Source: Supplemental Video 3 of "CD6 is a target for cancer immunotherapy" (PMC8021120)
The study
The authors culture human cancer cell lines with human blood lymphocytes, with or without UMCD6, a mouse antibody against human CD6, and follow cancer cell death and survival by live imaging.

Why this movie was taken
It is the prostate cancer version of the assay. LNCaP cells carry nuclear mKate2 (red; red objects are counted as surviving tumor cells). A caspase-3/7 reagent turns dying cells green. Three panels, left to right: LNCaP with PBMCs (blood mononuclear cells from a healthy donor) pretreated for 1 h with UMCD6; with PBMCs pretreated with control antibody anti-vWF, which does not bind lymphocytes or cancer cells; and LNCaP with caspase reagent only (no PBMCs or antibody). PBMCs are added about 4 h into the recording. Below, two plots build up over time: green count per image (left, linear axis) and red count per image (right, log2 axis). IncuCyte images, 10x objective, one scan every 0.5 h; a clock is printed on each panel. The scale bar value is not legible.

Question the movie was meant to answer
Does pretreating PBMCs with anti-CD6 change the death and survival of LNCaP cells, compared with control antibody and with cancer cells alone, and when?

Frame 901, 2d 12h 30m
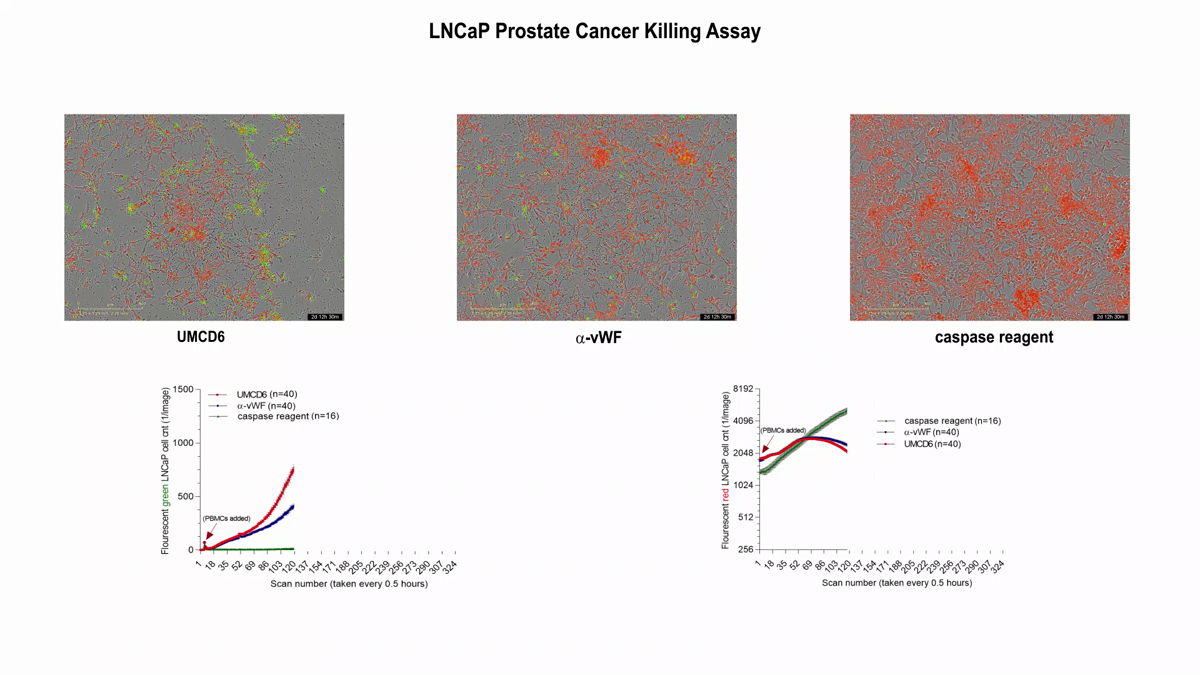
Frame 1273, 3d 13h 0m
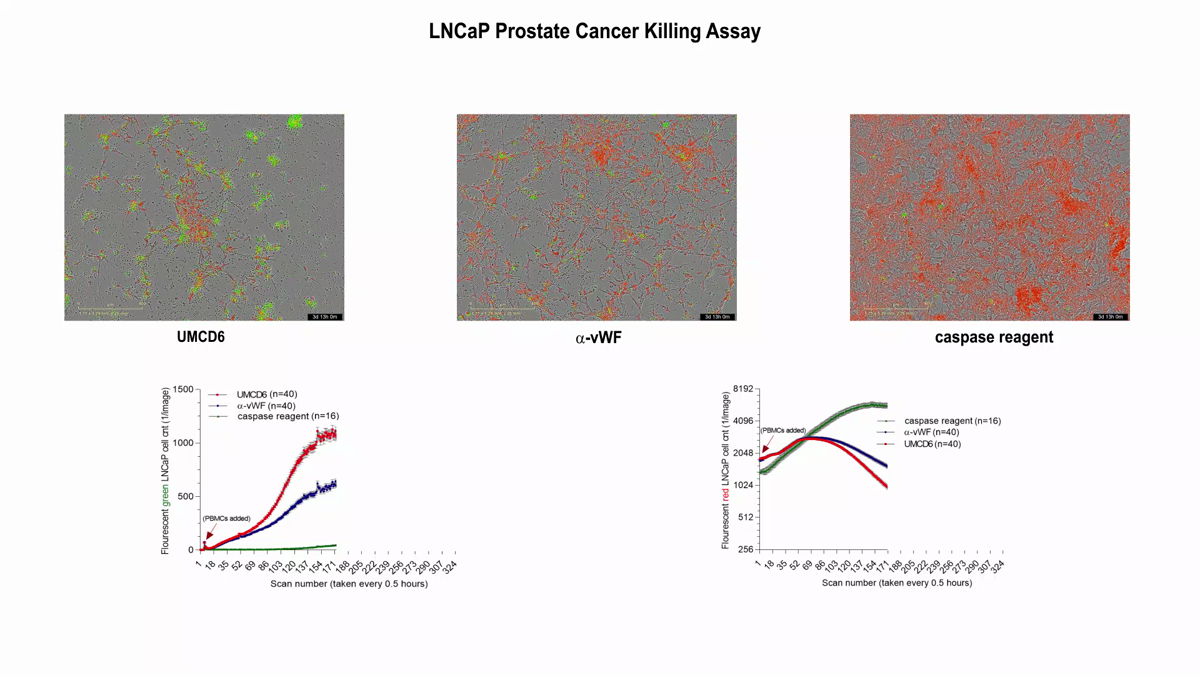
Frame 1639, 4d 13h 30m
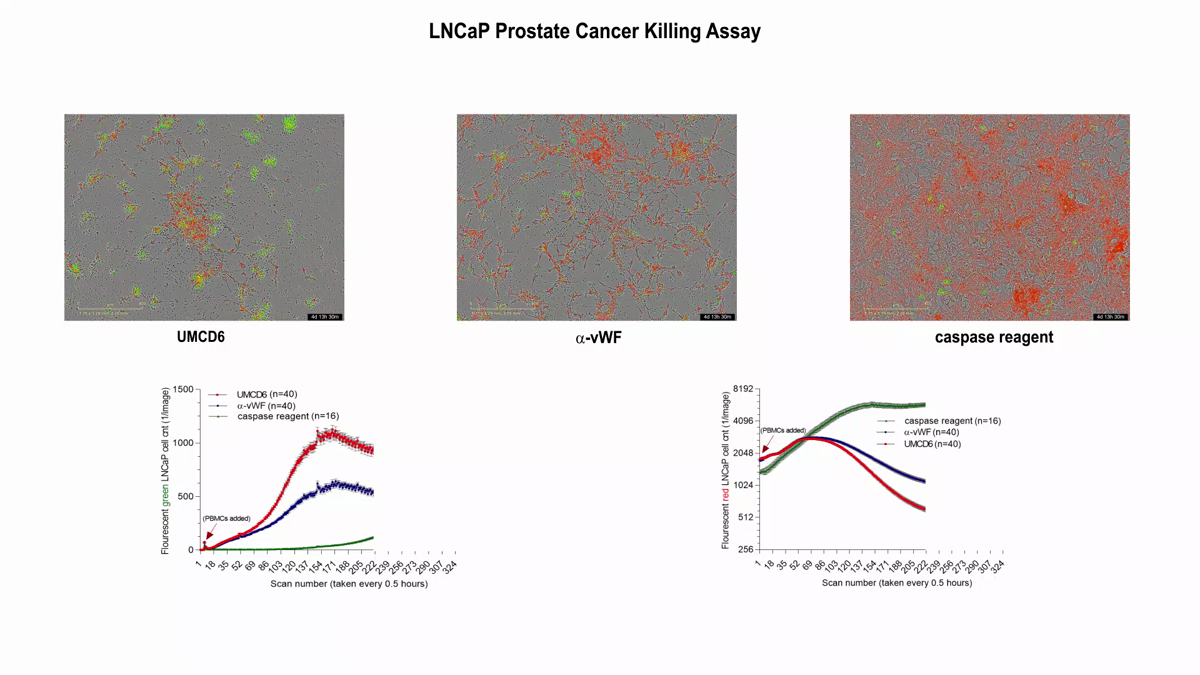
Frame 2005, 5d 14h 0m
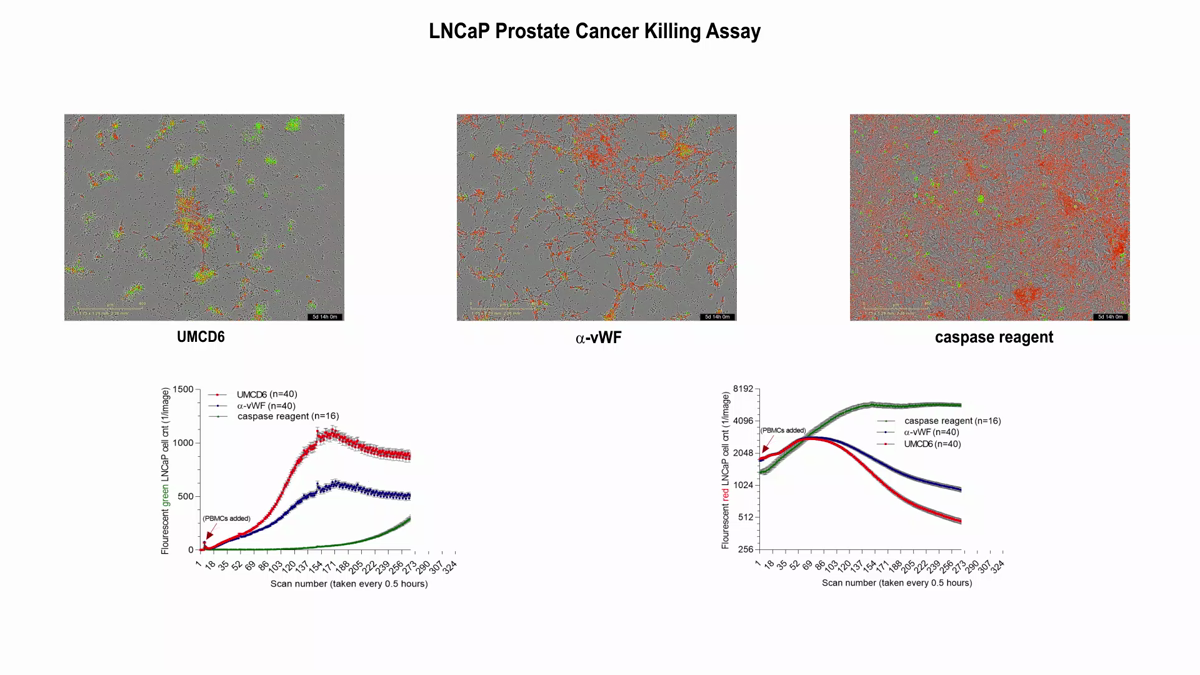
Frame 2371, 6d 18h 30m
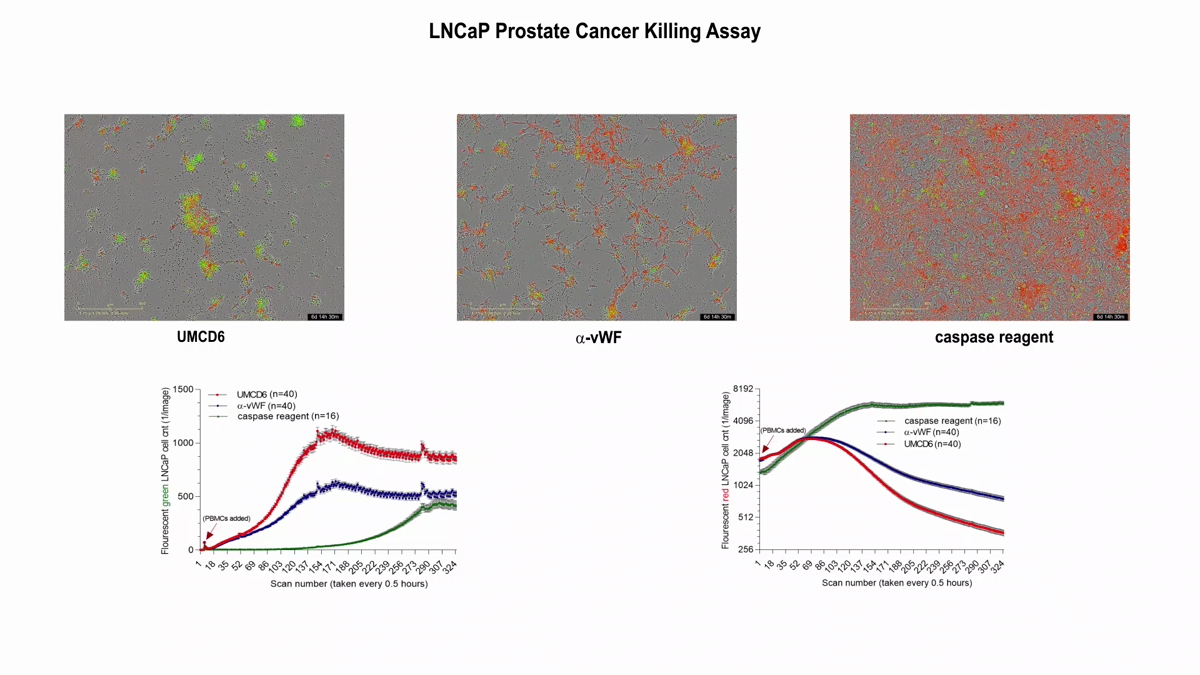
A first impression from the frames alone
Killing slows at about the same clock time in both co-cultures, although very different numbers of targets remain. Seen: both log survivor curves bend toward flat during about days 3.5-4.5. At that point about 1,000 targets per image remain with UMCD6 and about 1,550 with anti-vWF, and fractional losses then fall in parallel (about 40% then 25% per day versus just under 30% then 15%). The control reaches about 930-1,000 survivors near day 5.5 while losing under 1% per hour. The UMCD6 well passed the same survivor number near day 3.5 while losing nearly 3% per hour. Inference: the slowdown follows elapsed time rather than target number or effector-to-target ratio, which points to a shared effector lifespan, exhaustion or cytokine decay. UMCD6 would then raise the height of a killing pulse more than its duration. Survivors that become resistant on the same schedule would look similar.

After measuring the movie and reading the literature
Prostate cancer killing slows on schedule
In one prostate cancer experiment, loss of cancer cells speeds up and then slows at nearly the same times with or without the CD6 antibody, although very different numbers of cancer cells remain; the curves cannot tell tired killer cells from protected cancer cells, and only about half of the paper's comparable experiments look similar.

The tests that would settle the cause (fresh targets or fresh lymphocytes at day 4, varied ratios) cannot be run here, so the mechanism is untested. What follows rests on one LNCaP experiment: two mean curves, each labelled n=40.

The first reader saw that killing slows at the same clock time with or without the anti-CD6 antibody, though far fewer targets remain with it, and proposed that effectors run down on a fixed schedule.

The observation holds. I digitised the survivor curves, the same as Fig 2F. The bends fall at 98.5 h with UMCD6 and 100.0 h with control antibody. About 756 and 1,244 targets remain at half-fall above baseline. At 1,000 survivors the UMCD6 culture loses 2.7% per hour and the control 0.7%. Net loss rates are almost proportional, about 1.8-fold, on rise and fall; late on, the ratio drifts toward 1.2. Single fields do not show the synchrony cleanly.

The inference is weaker. A shared-time pulse fits well (rms 0.9-1.3%), but so does a model without effector decline (1.0%): killing starts at a common time and removes susceptible cells at similar rates, leaving 28% protected with UMCD6 and 53% without. Target number or a kill budget fits worse (2.6%), as does one shared protected fraction (4.1%). I cannot choose between ageing effectors and protected targets.

Other experiments are split: of the paper's six PBMC experiments, three look similar, two speak against and one ends too early. Movie 1 agrees roughly, with loss peaks near 106-122 h in three arms, though decline starts earlier with UMCD6. Fig 2B agrees by eye. In movie 2, NCI-H460 survivors flatten with UMCD6 as control killing begins. In Fig 5B, UMCD6-treated PBMCs kill to 205 h without slowing while control PBMCs slow, contrary to the reader's 'height, not duration'. Fig 2D ends while UMCD6 killing still accelerates.

Measurement problems remain. Counts are net of division. Red nuclei appear to be counted without excluding caspase-positive cells, and in the UMCD6 field overlapping colour rises to about two thirds of red-bearing area, so late 'survivors' probably include dying clumped cells. A jump in green count near 75 h sits at the loss peak; a second jump near 141 h was not followed by a change in loss.

The paper plots these curves, but the passages read do not discuss the slowing. NK cells losing killing capacity over hours is known (PMC1828617). This is a modest kinetic regularity, a new case of a known kind.

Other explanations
1. Target-number dependence: rms 2.62%, at its parameter bound; at equal N the net hazards differ up to 3.8-fold, although they agree at N=2,600. About 5%.
2. Kill budget per effector: rms 2.60%. Cumulative loss from peak at half-fall is 2,024 and 1,706 per image, only 19% apart, so a soft budget is not excluded. About 5%.
3. One protected fraction common to both arms: rms 4.10%. Rejected in this form.
4. Plate-wide handling: green counts jump in both co-cultures at about scan 150 (74.5 h), close to the hazard peak, and again near scan 284. The second jump is not followed by a change in hazard (anti-vWF 0.70 to 0.71 %/h); the first is unexplained and the Methods passages read mention no feeding. About 5%.
5. Counting: red events are mKate2 nuclei and the Methods passage states no exclusion of green-positive ones. In the UMCD6 field, yellow as a share of red plus yellow area is about 0.4 near day 4 and 0.68 at the end; in anti-vWF about 0.1 and 0.2. Late UMCD6 'survivors' probably include dying clumped cells, and clumping can merge objects. As main cause, about 5%.
6. Regrowth balancing death: LNCaP alone grew 2.0-2.5 %/h at 36-48 h. Birth in the co-cultures is unmeasured; it may modify A or B.

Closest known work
Nearest: PMC1828617 (opened at keyword passages). IL-2 activated NK cells kill about four targets in 16 h, lose perforin and granzyme B, become 'exhausted', mostly survive and are restored by IL-2; rituximab almost doubles killing frequency. Same: falling killing by surviving effectors, and an antibody that raises killing. Differs: hours not days, purified NK, 221 targets. Left as new: only the comparison of bend time with remaining target number in two arms over a week, in one experiment.
PMC8021120 (source, opened): same curves plotted, no kinetic analysis in passages read.
PMC10821976 (opened at keyword passages): UMCD6 effect in vivo may be more sustained than anti-PD-1; speaks against 'height, not duration'.
PMC12086168 (opened at keyword passages): itolizumab, 120 h endpoint chosen from kinetic assays in a supplement I did not see.
PMC13511485 (opened): no keyword match.
PMC7386628 and PMC11698905 (abstract openings only): models of delayed CTL killing and of exhaustion.

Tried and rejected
PBMC movement, to ask whether effectors stop at day 4: frame-to-frame correlation was ruined by duplicate frames; at 10-frame lag it was near zero, and persistence of dark cells rose only slowly (about 1.2 to 1.9 times chance, UMCD6), with the cancer-cell-only panel equally variable and no positive control. Uninformative. A suspected 4 h clock gap before frame 2371 is a misread label: the panel reads 6d 14h 30m. A first set of model fits hit degenerate minima and the next returned no output; only the bounded refit, three starts per model, is used. Fig 2B and 5B were read by eye only.

